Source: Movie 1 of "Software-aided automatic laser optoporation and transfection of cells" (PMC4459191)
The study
The authors built a microscope with custom software that picks positions on adherent cells from image contrast, moves the stage to centre each position on a fixed focus of a femtosecond near-infrared laser, and opens a shutter to illuminate it. The aim is to make cell membranes transiently permeable (optoporation). Experiments used Chinese hamster ovary (CHO) cells; the movie legend does not restate the cell type.

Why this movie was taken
It demonstrates a run of the software. The single panel is the "still image" from the interface: a bright-field camera image, with no fluorescent reporter described; the meaning of the green tint is not stated. Open circles mark positions chosen by the software; filled circles mark positions already illuminated (100 ms each). The image is held fixed while one field is treated, then replaced as the stage moves to another field in a meander pattern. Counters show shots and time (min:s). The run lasts about 15 min: first 30 s in real time, the rest time-lapse. A field is about 220 × 280 µm; no scale bar.

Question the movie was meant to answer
Where does the software place targets relative to the cells, and how does it work through them and through successive fields?

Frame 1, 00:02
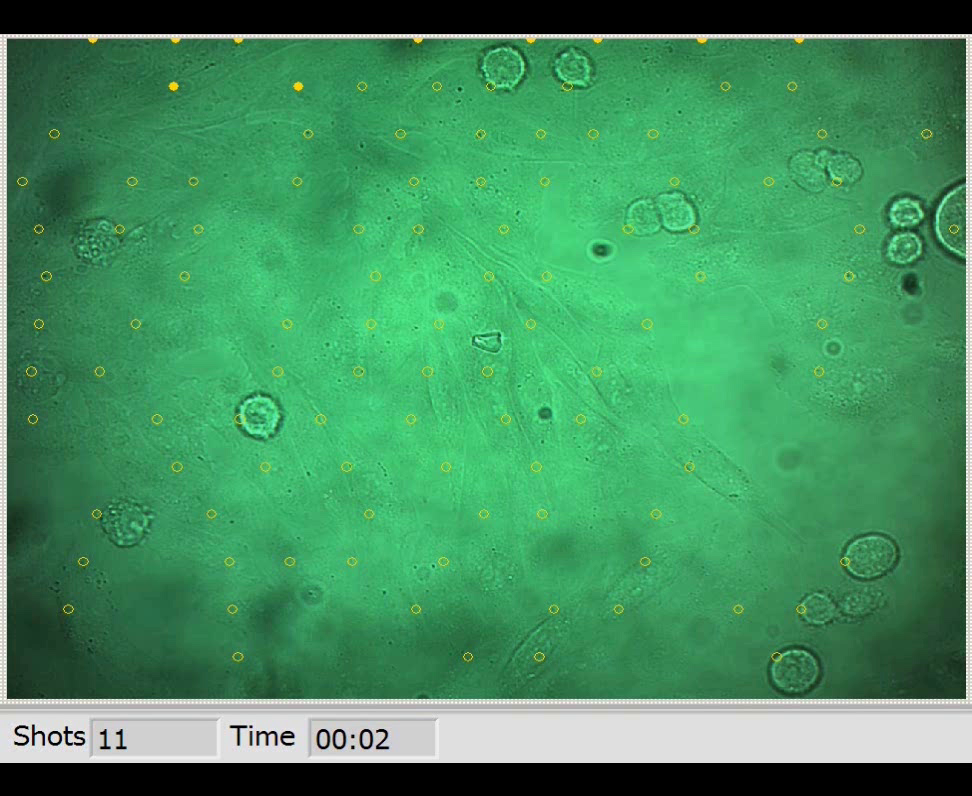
The cells here are adherent mammalian cells, probably the CHO cells used in the study, and each is enclosed by a lipid bilayer that normally excludes DNA and other large polar molecules. Tightly focused femtosecond near-infrared pulses are known to disrupt membrane locally through multiphoton ionisation, opening a transient pore. Cargo can enter until the cell reseals it, typically by calcium-triggered membrane repair, so the dose must open the membrane without killing the cell. This run probes where contrast-based targeting places those hits.

Most cells are flattened into a thin, nearly transparent layer, with faint long edges and spindle-shaped bodies running diagonally through the centre, as expected of firmly attached cells. Others are rounded and refractile, some in pairs; they could be in or just past mitosis, or loosely attached or dying, and the coarsely granular ones look more like stressed cells. Open targets cross the flat layer in rows, and several sit on the rims of rounded cells, where contrast is strong. With rows only about 15 µm apart, one spread cell could be hit more than once.

Treatment has just begun: 11 shots, along the top two rows. Because the image is held, it cannot show poration or resealing.

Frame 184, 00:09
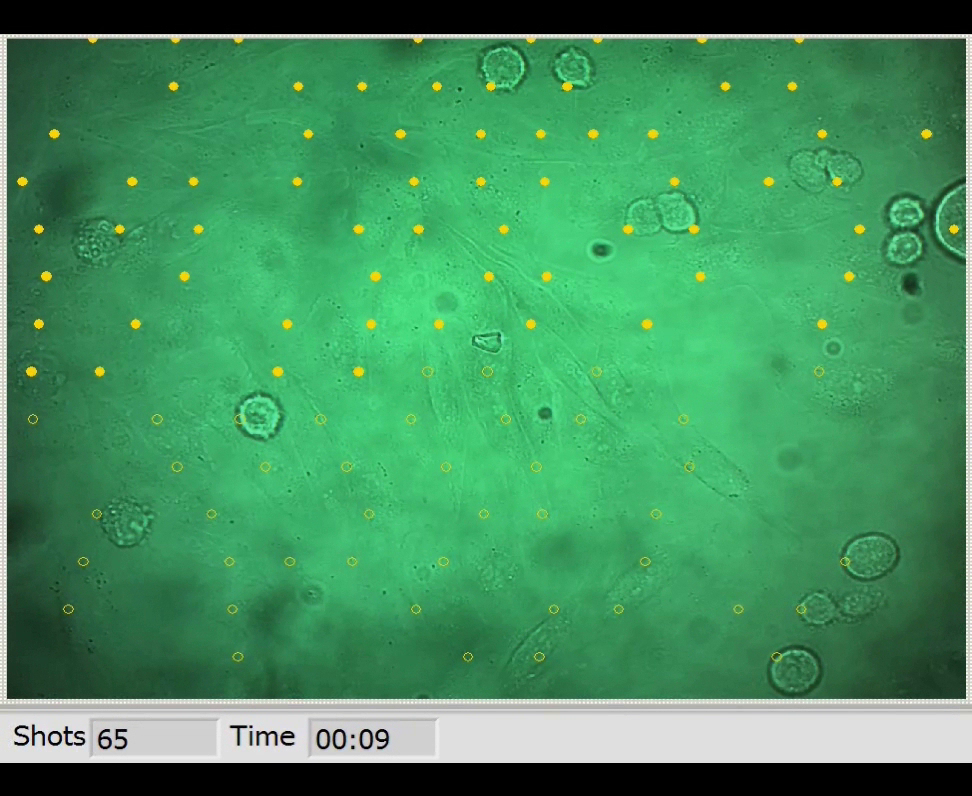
The laser is stepping through cells faster than any of them could fully recover. Between 00:02 and 00:09 the count rises from 11 to 65, about 130 ms per shot, so the 100 ms exposure takes most of the cycle. Each row is treated in the same direction and successive rows follow about a second apart. Resealing times of 10 to 100 s have been reported for perforated CHO cells (cited in PMC10308995), so a spread cell spanning two rows would probably still be leaky when hit again, admitting more cargo but also more calcium.

The flat layer takes most of the hits. Both rounded cells near the upper edge were hit on their rims, as were both cells of the pair right of centre and the edge of the granular cell at left. The two small rounded cells near the right edge carry no target, so they go untreated. Rounded cells stand taller, so a focus set for the flat layer may miss their membrane. The held image cannot show whether any membrane opened.

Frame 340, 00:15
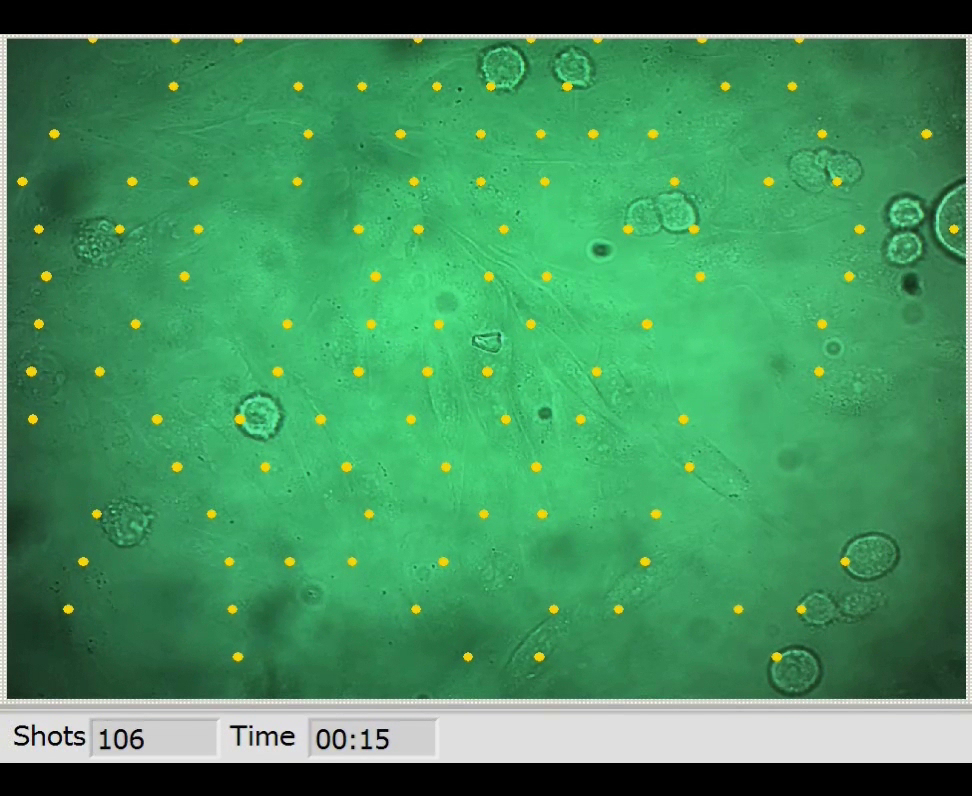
Every target in this field has now been illuminated, so its cells should be at different stages of recovery: any opened in the first rows have had over ten seconds to reseal, while the last row has just been hit. The count rises from 65 to 106 in about 6 s, a similar pace to before.

The lower rows strengthen the case for repeat hits. The two spindle-shaped cells near the lower edge each carry two marks on or close to their outlines, about a second apart, probably too soon for full repair between hits. By contrast, the lower rounded and oval cells are marked mostly on one rim, and the right-hand partner of the lower-right pair gets no mark. Contrast-based selection thus doses cells unequally. The flat area at lower right is also largely spared, either because its cells are too thin or defocused to register or because few are there. Membrane opening and survival remain untested in this held image.

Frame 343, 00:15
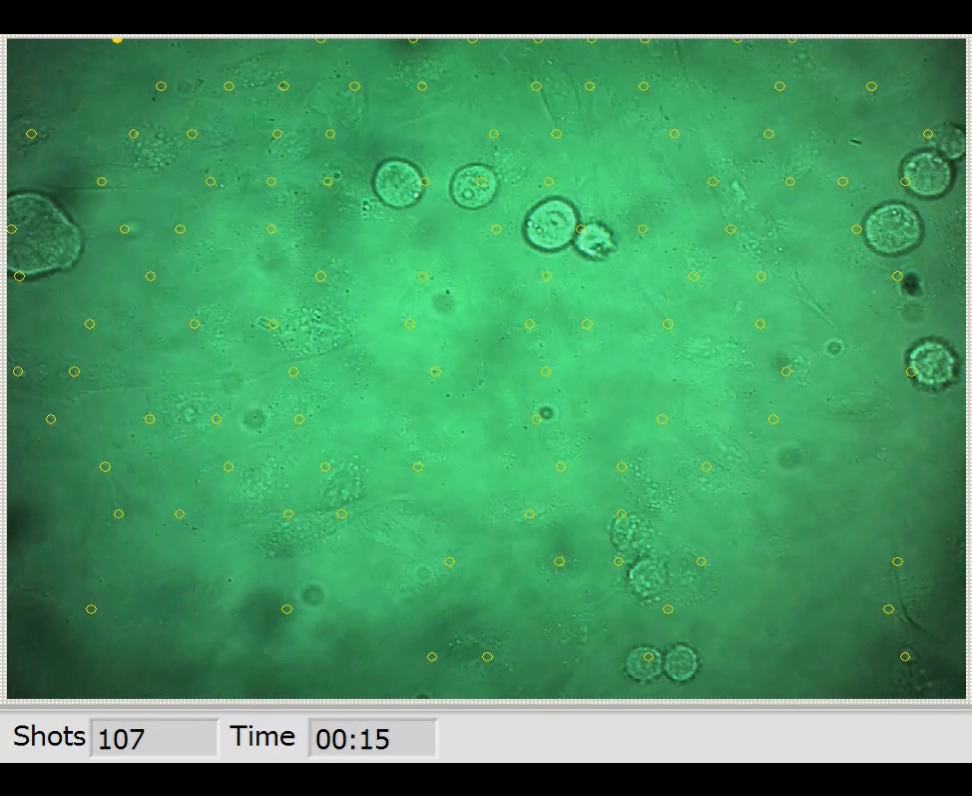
The laser now reaches a fresh group of cells, and those just treated leave view before any resealing could be seen. Only one target is filled (shot 107), so nearly all the cells shown here are untreated. The large cell cut off at the left edge may be the one cut off at the previous field's right edge, since both are cut at a similar height, which would mean a move to the adjoining field. The match is uncertain: the earlier cell looked rounder and more refractile, and no shared strip of culture can be recognised. If it is the same cell, it was hit about ten seconds ago and carries two more targets, so a cell spanning the border can get extra doses.

This flat layer shows faint granular patches, probably organelles crowded around nuclei, and fewer clear spindle outlines. Targeting remains uneven: one rounded cell is marked inside its body, another on its rim, and one partner of the lower pair not at all. One target lies where a smooth round cell meets a shrunken, ragged neighbour, possibly dying. Another abuts a dark spot that stayed in place when the field changed, so that contrast belongs to the optics rather than a cell.

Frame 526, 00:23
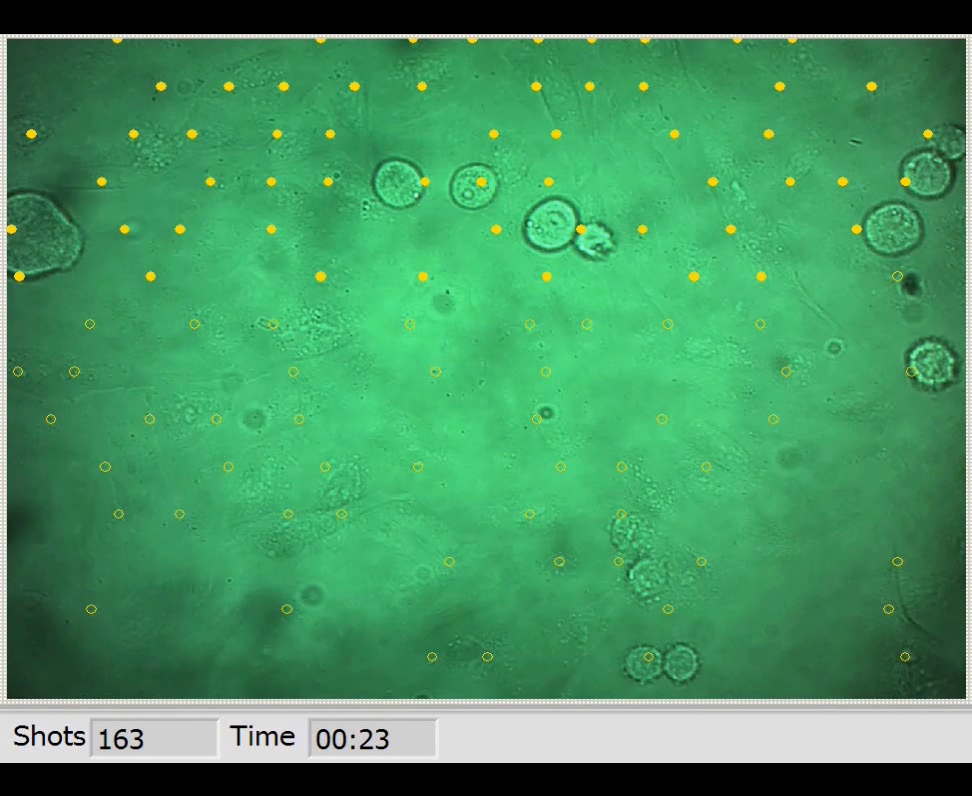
Some cells have now probably taken several doses before they could reseal, above all the large cell cut by the left edge. It is hit once inside its body and about 1.3 s later on its lower rim. If it is the cell already hit in the previous field, this makes three doses within about 20 s, with a rising risk of calcium overload.

The two rounded cells side by side are hit in consecutive shots, one on its rim and the other inside its body. At one fixed focal height these exposures may not be equivalent: the beam could cut the membrane in one and mostly cytoplasm in the other. The smooth cell and its ragged neighbour share a single shot at their contact, so either or both could be opened.

Most of the 56 new shots fall on the flat layer, some beside granular, probably perinuclear patches. Plasmid DNA diffuses poorly through cytoplasm, so entry there might favour expression over entry at a distant edge. The held image shows no cell response.

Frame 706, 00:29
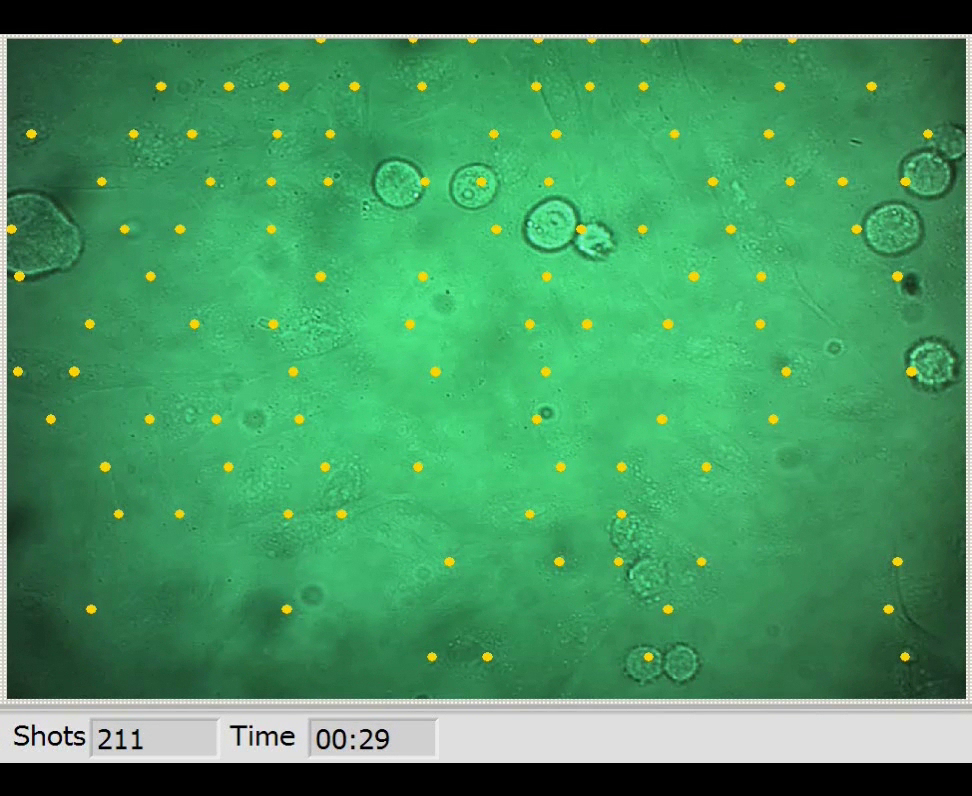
Every target in this second field has now been illuminated, so its cells should span fresh exposure to about 14 s of possible repair. The field took 105 shots, almost the same as the first field's 106, although its cells look different. Two fields alone cannot tell whether dose follows target spacing or cell cover. At roughly one shot per 590 µm², a spread cell of typical size would average one to a few hits.

That average hides unequal exposure. One flat cell, judged by its granular, probably perinuclear patch, is marked on two sides about a second apart. The rough-edged rounded cell at the right edge is hit on its rim. Of the two granular rounded cells below centre, the upper is marked on its rim, while the lower has marks only just outside its outline and may escape. In the touching pair below, possibly recent daughters, only one partner is hit. The held image still shows no permeability or survival.

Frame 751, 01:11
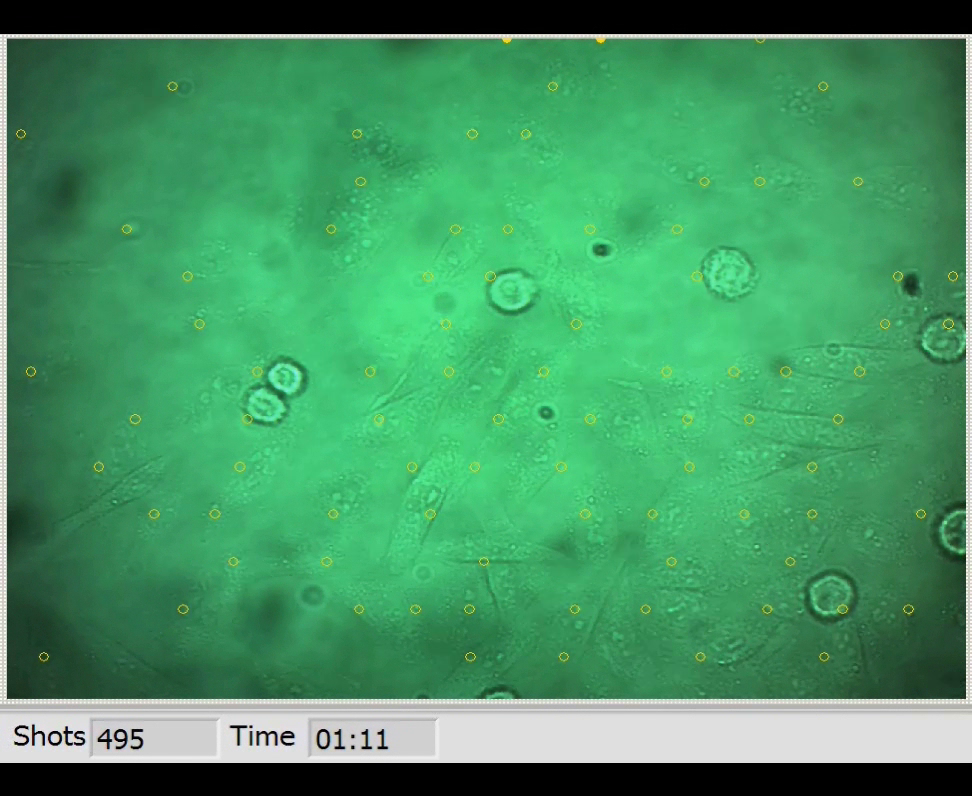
Cell membranes over several new fields have now been exposed, and the cells' cover and form increasingly shape who gets dosed. The count rises by 284 in 42 s, about 150 ms per shot including field changes. Two thinly covered fields, with scattered rounded cells over a faint layer, took only 53 shots (seen at 01:01) and 37 (seen at 01:08), against 90 to 106 in the fields before them. Sparse or low-contrast layers therefore get fewer hits.

The current cells fit this: more than half the targets lie in the lower half, where spread, spindle-shaped cells show edges and nuclei. One elongated cell is marked near its edge and by its nucleus; a pore there would probably shorten plasmid's path but risk nuclear damage. Rounded cells are still marked on the rim, inside, or not at all.

The lobed, refractile cells seen at 00:47, attached to a thin spindle cell, resembled blebbing or dying cells before their own targets were illuminated, so those shots did not cause it. Resealing and survival remain unseen.

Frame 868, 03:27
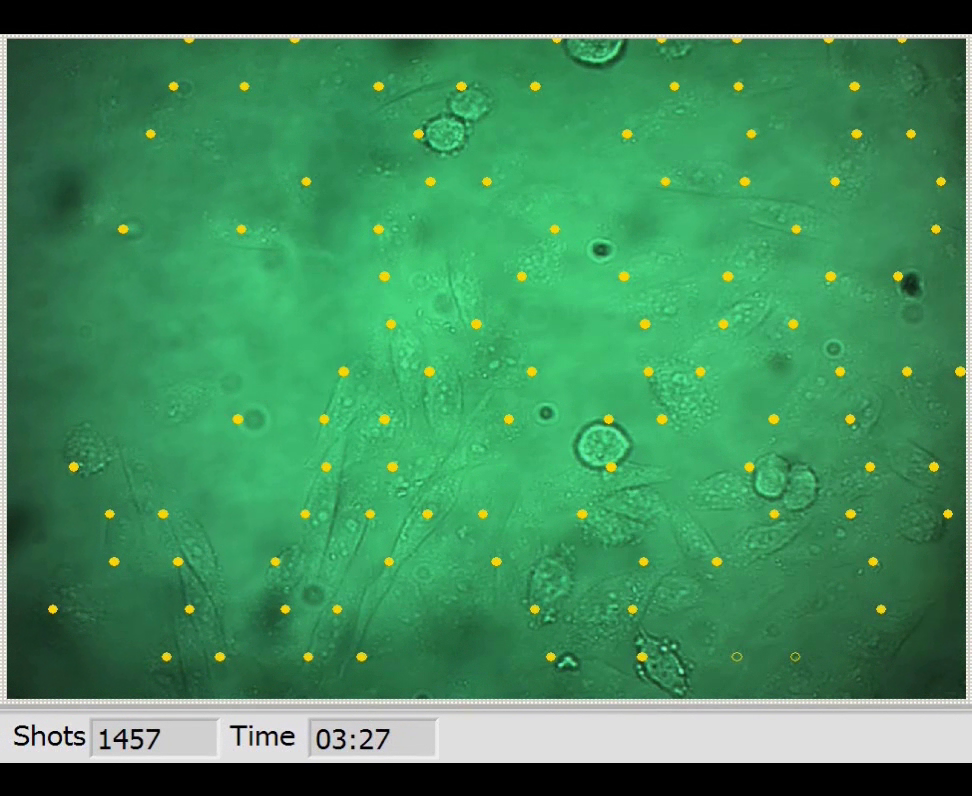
Membrane hits continue at about 140 ms per shot, with 962 more in 136 s, and cell cover keeps setting where they land. At 01:56 a broad, nearly featureless area, probably cell-poor or holding very thin cells, drew almost no targets, while cells around it did; this again points to cover as a control on dose.

The present field, with about 100 targets and two still open, shows unequal exposure again. The rounded cell below centre was hit on its upper rim and, about a second later, on its lower rim. A spread granular cell above it took two consecutive shots near its edge, probably too close together for repair between them. The touching pair to its right is marked only just outside its outline and may have escaped.

The ragged, beaded cell near the lower edge looks retracted or dying, and the held image predates its shot. Marks also recur beside the same fixed optical spots, so some pulses probably miss cells altogether. Permeability and survival remain unseen.

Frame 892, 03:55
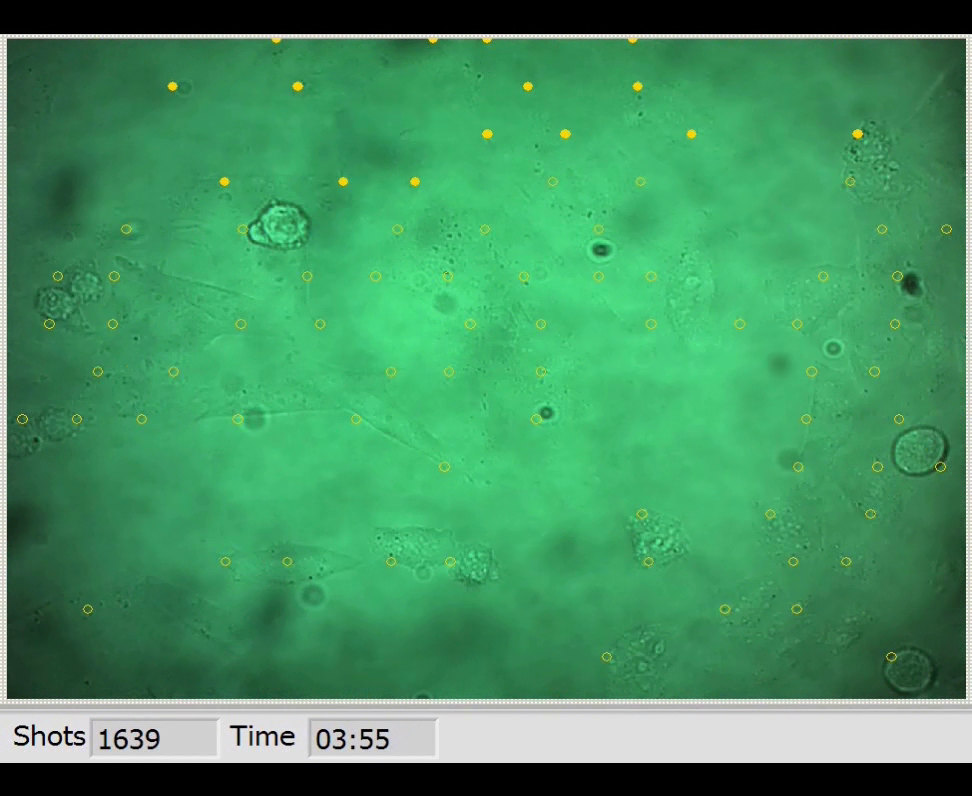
The laser has crossed into a thinner stretch of the culture, where fewer cells receive hits. The count rises by 182 in 28 s, about 150 ms per shot, but the next fields hold only about 33, 57 and 74 targets, against about 100 before. This supports the view that cell cover sets the shot number. Because some marks still abut the fixed optical spots, a larger share of pulses probably misses cells here.

The current field has about 80 targets, 15 already illuminated. The granular cell near the upper right has been hit at its upper edge, with a second target waiting at its lower edge; a compact granular cell below centre has two targets about a second apart. The elongated cell right of centre carries none. The rounded cell with a side protrusion, perhaps a bleb or retracting process, has a target just beyond the protrusion's tip and may escape. Its shape predates any shot in this field. Permeability and resealing remain unseen.

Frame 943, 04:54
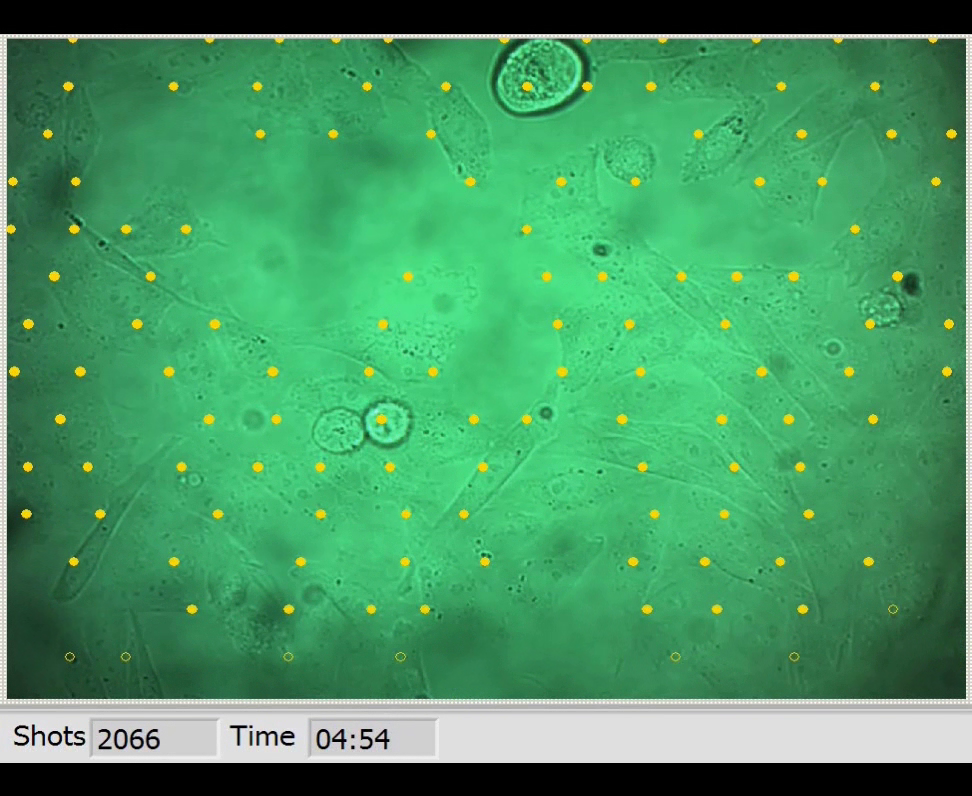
The laser has moved back into well-covered culture, and the cells again draw many hits. The count rises by 427 in 59 s, about 140 ms per shot, and the last three fields hold about 115 to 131 targets each, against 33 to 80 in the thinner stretch. Within the current field, the smooth gap between cells above centre is nearly spared, further supporting cell cover as the control on dose.

The large oval cell at the upper edge took consecutive shots inside its body and on its rim. At roughly 25 µm across, against about 15 µm for the other rounded cells, it may be polyploid or swollen and dying; the held image predates those shots. In the touching pair, only the more refractile partner is hit. The long, thin process at left took two hits about a second apart; plasmid entering there would probably reach the nucleus poorly. Permeability and survival remain unseen.

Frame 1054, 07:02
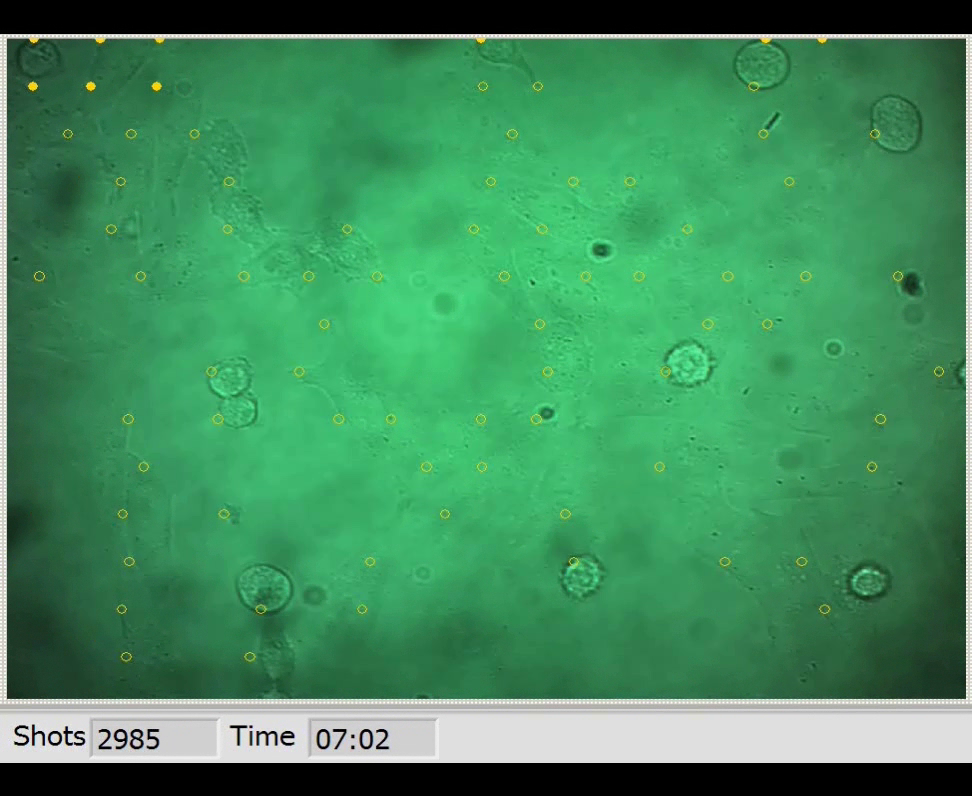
Cells keep being hit at a steady pace, 919 more shots in 128 s (about 140 ms each), so what varies is how many hits each stretch of culture takes. At 06:42 aligned spindle cells filled much of the field and drew dense rows of targets. At 06:21 the broad gap below its elongated cells was almost spared. The current layer is faint and has about 77 targets, nine already illuminated, which again fits cell cover setting dose.

Rounded cells stand out here, and contrast mostly places their targets on rims. The one near the upper right has been hit on its upper rim, with its lower rim due about a second later, probably before resealing; the refractile one at lower right has no target. Three have knobbly outlines, perhaps blebbing or retracting under stress, but the image predates this field's shots. One target abuts a dark rod, probably debris, so that pulse may be wasted. Permeability remains unseen.

